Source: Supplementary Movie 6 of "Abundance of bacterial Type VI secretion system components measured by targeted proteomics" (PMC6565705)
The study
The authors measure copy numbers of Type VI secretion system (T6SS) proteins in three bacterial species by targeted mass spectrometry, and compare protein levels in Vibrio cholerae with T6SS assembly seen in live cells under different conditions and in deletion mutants.

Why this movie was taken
It examines V. cholerae lacking the baseplate protein TssE together with one other secreted T6SS protein. Three panels, left to right as labelled: ΔvgrG1ΔtssE, ΔvgrG3ΔtssE and ΔtseL-tsiV1ΔtssE. VgrG1 and VgrG3 are spike proteins that are secreted; TseL is a secreted effector and TsiV1 an immunity protein. All cells carry TssB-msfGFP (green), a tagged sheath subunit whose localization within the cell is used to monitor sheath assembly. Cells were grown to OD600 about 1.5, concentrated and imaged on a thin pad by fluorescence microscopy, one frame every 10 s for 5 min (clock in min:s). Each panel is 52 × 52 µm; scale bar 5 µm.

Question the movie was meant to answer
How is the sheath protein distributed in cells of each double mutant, does this change over time, and do the three strains differ?

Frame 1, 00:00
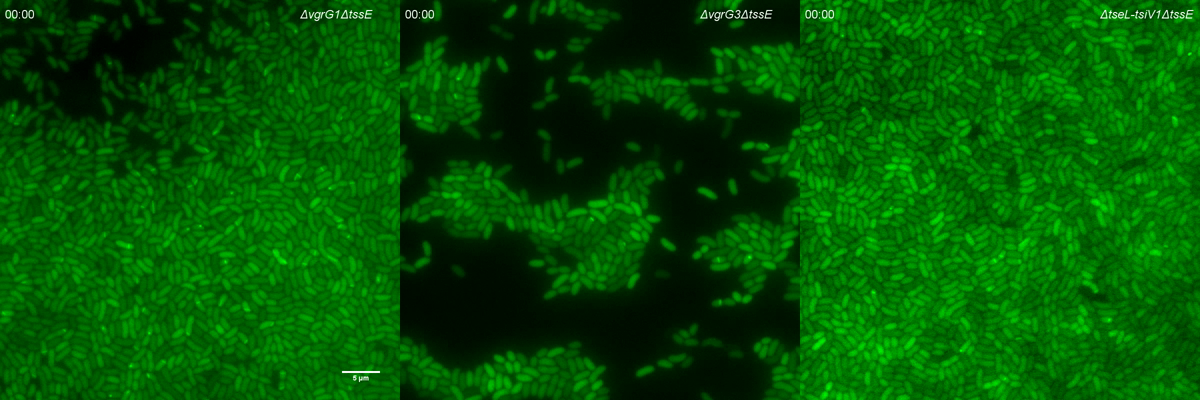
These Vibrio cholerae cells carry a contractile toxin-injection machine, the T6SS. From other work, a membrane complex anchors a baseplate, on which an Hcp tube capped by a VgrG/PAAR spike grows inside a TssB/TssC sheath that can span the cell. Contraction drives the spike, tube and effectors out within milliseconds, and ClpV then disassembles the sheath for reuse. TssE belongs to the baseplate. Reports on its loss differ: one study saw polar foci but no contractile sheaths without it (PMC7545191), whereas this study's own ΔtssE cells show sparse bars and foci. The double mutants ask whether assembly drops further when a secreted spike (VgrG1 or VgrG3) or the effector TseL, with its immunity protein TsiV1, is also missing.

At the start, nearly all cells in all three strains hold TssB-msfGFP spread through the cytoplasm, so the sheath subunit is made but mostly not polymerised. A minority of cells in every strain contain compact spots or short bars. Several bars in ΔvgrG1ΔtssE and ΔvgrG3ΔtssE lie across the cell and reach about its full width, roughly 0.7 µm, as a sheath limited by the cell envelope would. One ΔvgrG1ΔtssE cell, several times longer than its neighbours, holds a bright streak under 2 µm long. These could be extended or contracted sheaths, or aggregates. One frame cannot show turnover, and the unequal crowding prevents comparing the strains by raw counts.

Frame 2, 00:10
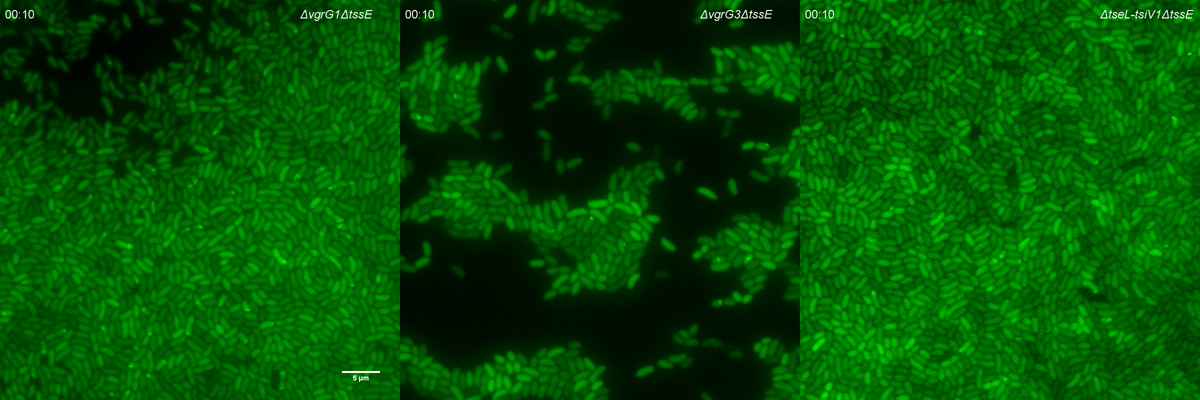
Over these 10 s the TssB pool stays mostly unpolymerised: nearly all cells in the three strains keep an even cytoplasmic signal. The long ΔvgrG1ΔtssE cell differs, because its streak lengthens slightly, from about 1.7 to 2 µm, and a second compact spot becomes distinct near the cell's other end. Both may be sheaths starting to form, though one interval is thin evidence. In the ΔtseL-tsiV1ΔtssE cells, compact foci, many near a pole or cell edge, stay in the same cells and positions, as does one short, rod-like structure.

In wild-type V. cholerae, a sheath assembles in about 20–30 s, contracts in under 5 ms and is taken apart over tens of seconds (PMC4632598), so 10 s should reveal only part of an active cycle. The foci that persist here could be finished sheaths waiting to fire, contracted sheaths awaiting ClpV, or aggregates, and one interval cannot separate these. Slight dimming is compatible with bleaching and need not mean TssB loss.

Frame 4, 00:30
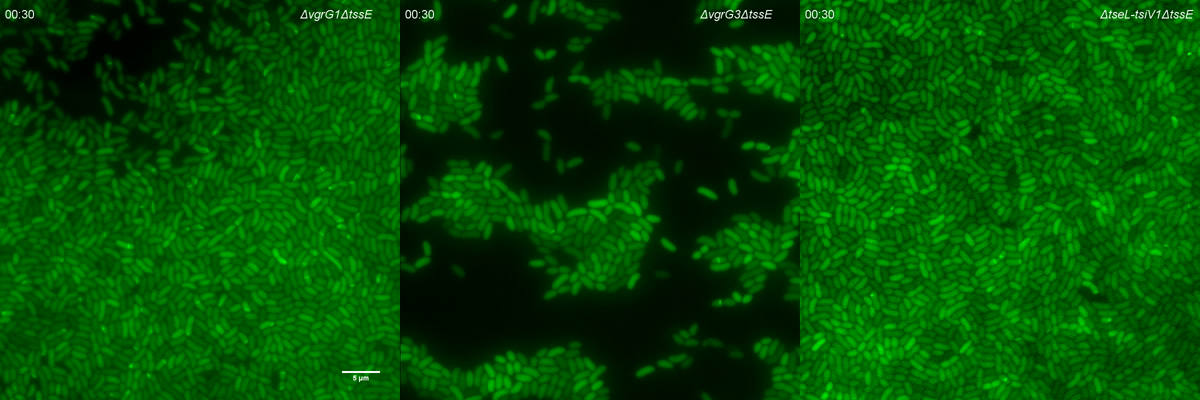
A few cells now visibly turn TssB into sheath, and others clear it, although nearly all keep an evenly filled cytoplasm. In the long ΔvgrG1ΔtssE cell, the streak grows along the cell axis from about 2 to 3 µm in 20 s, as a sheath does when subunits add to it. In another ΔvgrG1ΔtssE cell, a new spot at 00:20 has become a short bar by 00:30, and a new spot appears in a ΔtseL-tsiV1ΔtssE cell at 00:30. These starts show that a baseplate lacking TssE can still nucleate polymer.

In ΔvgrG3ΔtssE, three bright foci present at 00:10 have gone or nearly gone by 00:30, while their cells remain in place and in focus. Loss within tens of seconds fits contraction followed by ClpV disassembly, and argues that these foci were not inert aggregates. Other foci and bars in all three strains do not change. Since the subunit is plainly present everywhere, its supply is unlikely to be what limits assembly; most cells probably fail at initiation.

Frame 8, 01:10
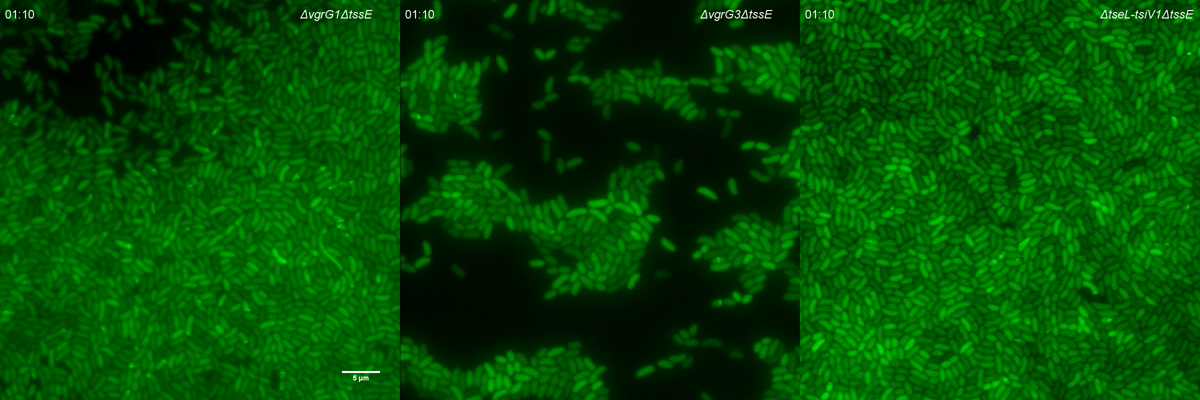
The T6SS in the long ΔvgrG1ΔtssE cell completes a sheath: its thin rod extends from about 3 to nearly 5 µm between 00:30 and 01:10, mostly at one end and at roughly 0.05 µm/s. The rod is narrower than the cell and follows its curve. In other work, sheath length rises with the space available, up to several micrometres in enlarged cells (PMC5511345), so a filamentous cell can hold such a structure. Growth is not obviously slow, so loss of TssE probably reduces how often a sheath starts rather than how fast it extends.

Elsewhere, sheaths appear to fire. In one ΔvgrG1ΔtssE cell, a bar crossing the cell tilts and, by 01:00, condenses into a compact spot; in another, a spot condenses at 00:40 and is gone by about 01:00. Two more ΔvgrG3ΔtssE foci have cleared by about 00:40. In ΔtseL-tsiV1ΔtssE, the spot that appeared at 00:30 has become a bar about 0.7 µm long, while several other foci shift to a cell edge. Nearly all remaining cells stay diffuse, so activity is sparse but present in all three strains.

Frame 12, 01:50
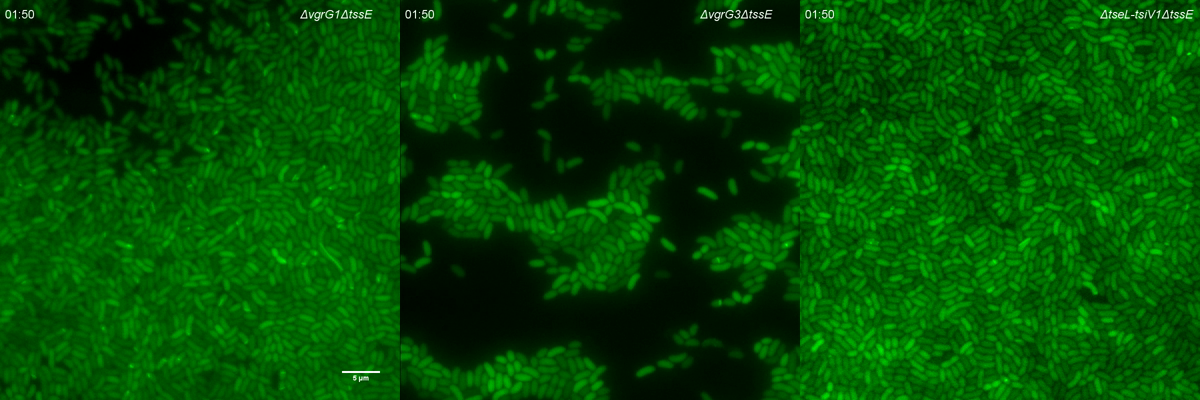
The rare sheaths in these mutants cycle at different stages. The long ΔvgrG1ΔtssE cell holds its rod at nearly 5 µm without further growth or contraction, an extended sheath apparently waiting to fire. In the same strain, the condensed spot seen at 01:10 is gone by 01:30, and in another cell one arm of an angled pair of bars condenses and fades. A ΔvgrG3ΔtssE cell assembles a new focus at 01:20–01:30. A bar in another ΔvgrG3ΔtssE cell changes abruptly at 01:40 into a compact body at a new place in the cell, as expected of contraction.

In ΔtseL-tsiV1ΔtssE, about five foci clear in this interval, several after first shifting to a cell edge, while cells around them stay at least as sharp. Contraction followed by ClpV disassembly explains this better than bleaching or defocus. Other foci, including one at a cell pole, do not change.

Most of the many hundreds of cells still show only diffuse TssB, so initiation, or extension beyond a very short stub, remains rare. No cell visibly rounds or lyses, but that says little about firing: these cells' neighbours are kin, and the strain lacking TsiV1 also lacks TseL.

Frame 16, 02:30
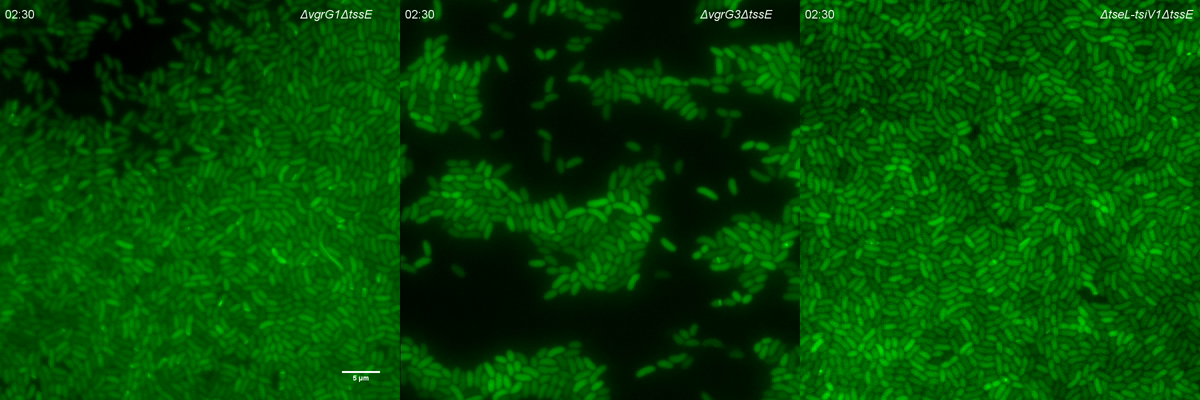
Sheath turnover continues in a few cells. A ΔvgrG3ΔtssE cell clears, by about 02:20, the compact body left after its bar collapsed at 01:40, so disassembly took some 40 s, within the tens of seconds reported for ClpV in wild type. A ΔvgrG1ΔtssE focus also clears by 02:20, after moving to the cell end. A ΔtseL-tsiV1ΔtssE cell that was evenly filled gains a bright focus at 02:20, a new assembly or an abrupt condensation of TssB.

Other structures wait. The rod in the long ΔvgrG1ΔtssE cell neither grows nor contracts, and at least three ΔvgrG3ΔtssE bars that span their cells' width remain as they were. In the ΔtseL-tsiV1ΔtssE cells, the brightest compact focus, the short rod-like structure and the focus at one cell pole keep their places, the polar one as distinct from its cell as at 01:50. These could be extended sheaths that lack a trigger, or stalled assemblies.

Nearly every cell still keeps a diffuse pool. Sporadic assembly is shared by the three strains, but similar-looking sparseness does not show that VgrG1, VgrG3 and TseL-TsiV1 matter equally.

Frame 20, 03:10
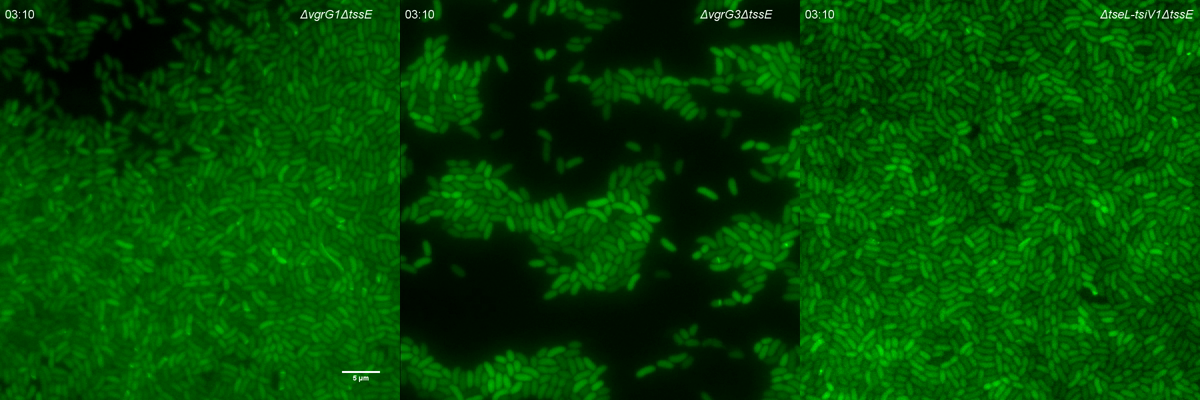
Two more ΔvgrG1ΔtssE cells complete a sheath cycle. In one, a bar that had lasted since about 00:30 condenses at 02:40 and is cleared by about 03:00. In the other, the remaining arm of the angled pair collapses by 02:40 into a bright spot at the cell pole and is gone by 03:10. Condensing toward one place and vanishing within about 30 s fits contraction toward an envelope anchor, then ClpV disassembly. The first of these bars stood for about two minutes, far longer than the 20–30 s a wild-type sheath takes to assemble, so without TssE a finished sheath may wait long before firing.

The rod in the long ΔvgrG1ΔtssE cell is still extended, as are the ΔvgrG3ΔtssE bars that span the cell width. In ΔtseL-tsiV1ΔtssE, the polar focus, the short rod-like structure and the focus gained at 02:20 all remain.

Cell-to-cell differences also hold. The brightest ΔtseL-tsiV1ΔtssE cells stay brighter than their neighbours, yet most remain evenly filled. If that brightness reflects subunit content rather than focus or overlap, extra TssB does not rescue assembly, which fits a block at the baseplate.

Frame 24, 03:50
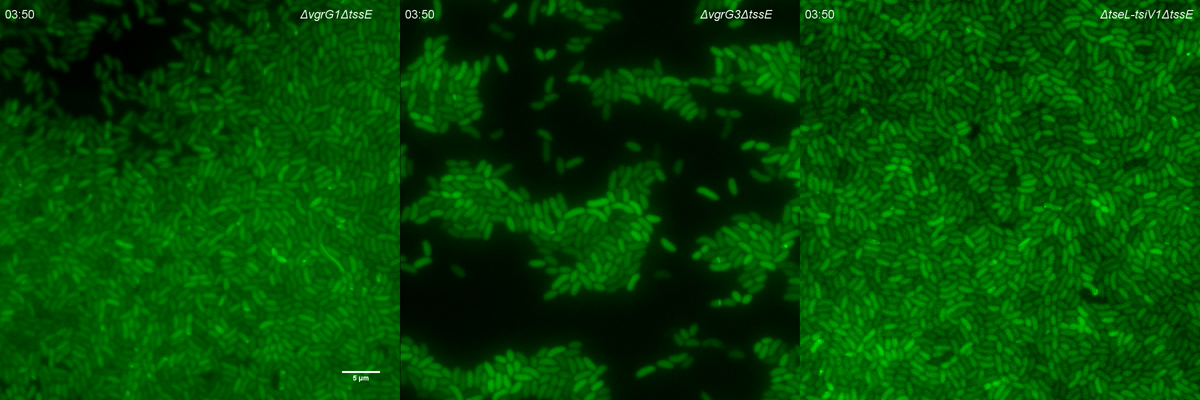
Assembly and firing stay sporadic. In a ΔvgrG3ΔtssE cell, the focus that assembled at about 01:30 holds its place for two minutes, then moves from mid-width to the cell edge at 03:40, probably a contraction onto its envelope anchor. A ΔtseL-tsiV1ΔtssE cell gains a new focus at about 03:20 while another loses one. The long ΔvgrG1ΔtssE cell still holds its rod, now for nearly three minutes at full length, and almost every other cell keeps a diffuse pool.

A narrow ΔtseL-tsiV1ΔtssE cell also gains a spot near one end, faint by about 03:30 and distinct at 03:50. Neighbouring cells are no sharper than before, so a change of focus is an unlikely cause, and TssB has probably gathered there. It could be a short assembly started on a defective baseplate, the compact product of a sheath that contracted between frames, or an aggregate. The brightest polar and edge foci in this strain remain in place. None of this separates the strain from the two vgrG mutants, which show comparable rare events.

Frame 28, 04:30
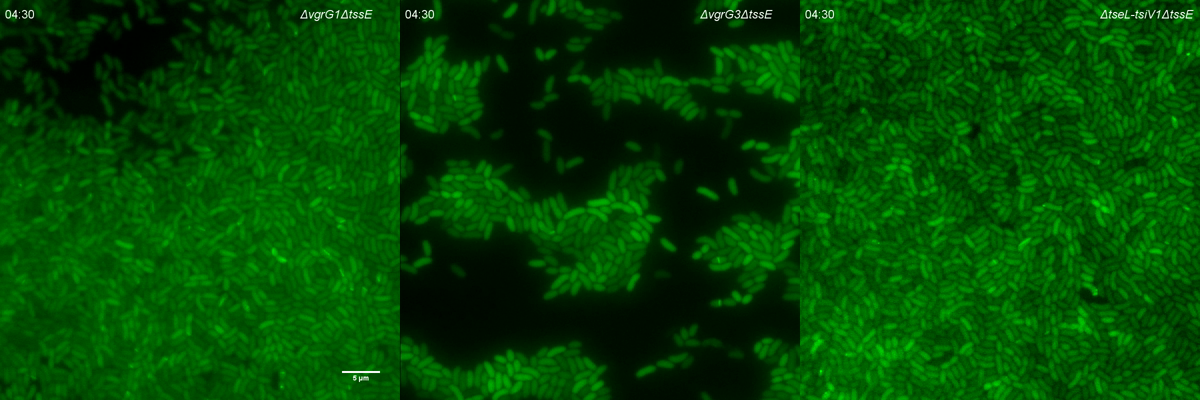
The long ΔvgrG1ΔtssE cell finally fires its sheath. The thin rod, about 4.6 µm long at 04:10, is replaced by 04:20 by two shorter, brighter and thicker pieces, about 1.7 and 1.0 µm, near where its two ends lay. Their summed length is about 60% of the rod's, close to the contraction to half length known for wild-type sheaths (PMC4632598). Two pieces suggest either that one sheath anchored or snagged at both ends tore, or that two sheaths lay end to end. By 04:30 the pieces are shrinking, as expected of ClpV disassembly. The sheath had stood extended for about three minutes, so TssE is not needed for contraction, although its loss may delay it.

In ΔvgrG3ΔtssE, the focus that moved to a cell edge at 03:40 shrinks and is gone by about 04:30. In the narrow ΔtseL-tsiV1ΔtssE cell, the spot seen at 03:50 stays compact at the same tip, neither extending nor clearing, so it is more likely a stalled assembly or aggregate. Nearly every other cell keeps its diffuse pool, and the strains show no clear difference in how their rare sheaths behave.

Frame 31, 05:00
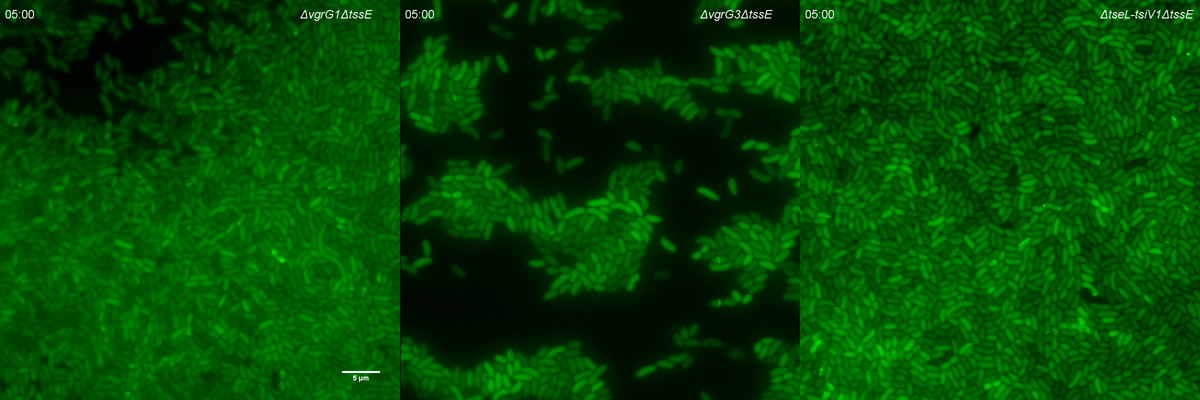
The long ΔvgrG1ΔtssE cell finishes its T6SS cycle: the contracted pieces shrink to small remnants by 04:40 and are gone by 04:50, and at 05:00 the whole filament is evenly filled with TssB. Breakdown within about 30 s of contraction is in the wild-type range, so ClpV recycling works normally once a sheath has fired, and the recovered subunits rejoin the cytoplasmic pool.

A bright ΔvgrG1ΔtssE cell, probably a dividing pair since it is pinched in the middle, gains a sharper spot in one half at 04:50–05:00. That may be a new assembly, but two frames cannot show whether it would grow. In the ΔtseL-tsiV1ΔtssE cells, the polar focus and the spot in the narrow cell stay compact and in place; the latter has now lasted over a minute. The width-spanning ΔvgrG3ΔtssE bars also remain.

Nearly every cell of all three strains ends as it began, with diffuse TssB. The movie supports a shared, severe shortage of sheath starts despite abundant subunit, with occasional full cycles in a few cells.

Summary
From other work, the *V. cholerae* T6SS grows a TssB/TssC sheath around an Hcp tube from a membrane-anchored baseplate. Sheath contraction drives out the spike and effectors, and ClpV then recycles the sheath. From 00:00 to 05:00, nearly all cells of the three double mutants, which lack the baseplate protein TssE, keep TssB-msfGFP spread through the cytoplasm. Subunits are therefore abundant but rarely polymerise, and the block probably lies at the baseplate, in initiation or very early extension.

Assembly is rare, not absent. In one filamentous ΔvgrG1ΔtssE cell, a sheath grows from about 1.7 to nearly 5 µm by 01:10, stays extended for about three minutes, contracts by 04:20 into two shorter, brighter pieces and is gone by 04:50. Smaller bars and foci in all three strains appear, condense, shift to a cell edge or pole, and clear within tens of seconds, which fits contraction and ClpV disassembly. Others persist for minutes and may be extended sheaths waiting to fire, stalled assemblies or aggregates. General dimming, and the blurring of ΔvgrG1ΔtssE, probably reflect bleaching and focus drift, not TssB loss.

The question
TssB is predominantly diffuse in all three double mutants, with a small minority of cells carrying foci or bars. The overall distribution barely changes, but individual structures do: ΔvgrG3ΔtssE loses about five foci by 00:40 and gains one at about 01:30 that clears by 04:30; ΔtseL-tsiV1ΔtssE loses about five between 01:10 and 01:50 and gains others at 00:30, 02:20 and about 03:20; ΔvgrG1ΔtssE shows several complete or partial cycles. The strains do not differ clearly in sheath dynamics.

The movie answers the question well for distribution and for the existence of sporadic turnover. It is weaker on frequency, because crowding and focus drift hide short sheaths and the ΔvgrG3ΔtssE field holds only about a third as many cells. The panels contain no ΔtssE-only control, but the study's companion movie of ΔtssE cells also shows tens of sparse foci and bars, while its ΔvasXΔtssE cells show none by the same criterion. So losing VgrG1, VgrG3 or TseL-TsiV1 does not visibly abolish the residual assembly as losing VasX does. Differences in density and brightness rule out a finer comparison.

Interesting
1. The filamentous ΔvgrG1ΔtssE cell builds a curved sheath far longer than a normal cell is wide, holds it about three minutes, then contracts it into two pieces totalling about 60% of its length. Wild-type sheaths assemble in 20–30 s and contract to about half length (PMC4632598). Either one sheath tore or two lay end to end. I am confident that it is a sheath cycle, less so about the split. Imaging every second with a ClpV reporter would separate the two.

2. At least three ΔvgrG3ΔtssE bars span the cell's width, about 0.7 µm, and last all five minutes. They could be extended sheaths that lack a trigger, perhaps because the TssE-less baseplate transmits it poorly. Confidence is low to moderate. ClpV recruitment, which marks contracted sheaths, would test this.

3. More foci clear than form early on, especially in ΔvgrG3ΔtssE before 00:40. Concentrating the cells, contact with the pad or light may have set off sheaths that were already extended. Confidence is low. A longer recording begun after a rest on the pad would test it.

4. A few dark, roughly cell-sized areas persist in the ΔtseL-tsiV1ΔtssE layer. They could be gaps, dead cells or cells with little TssB. Confidence is low. Phase contrast and a viability dye would separate these.

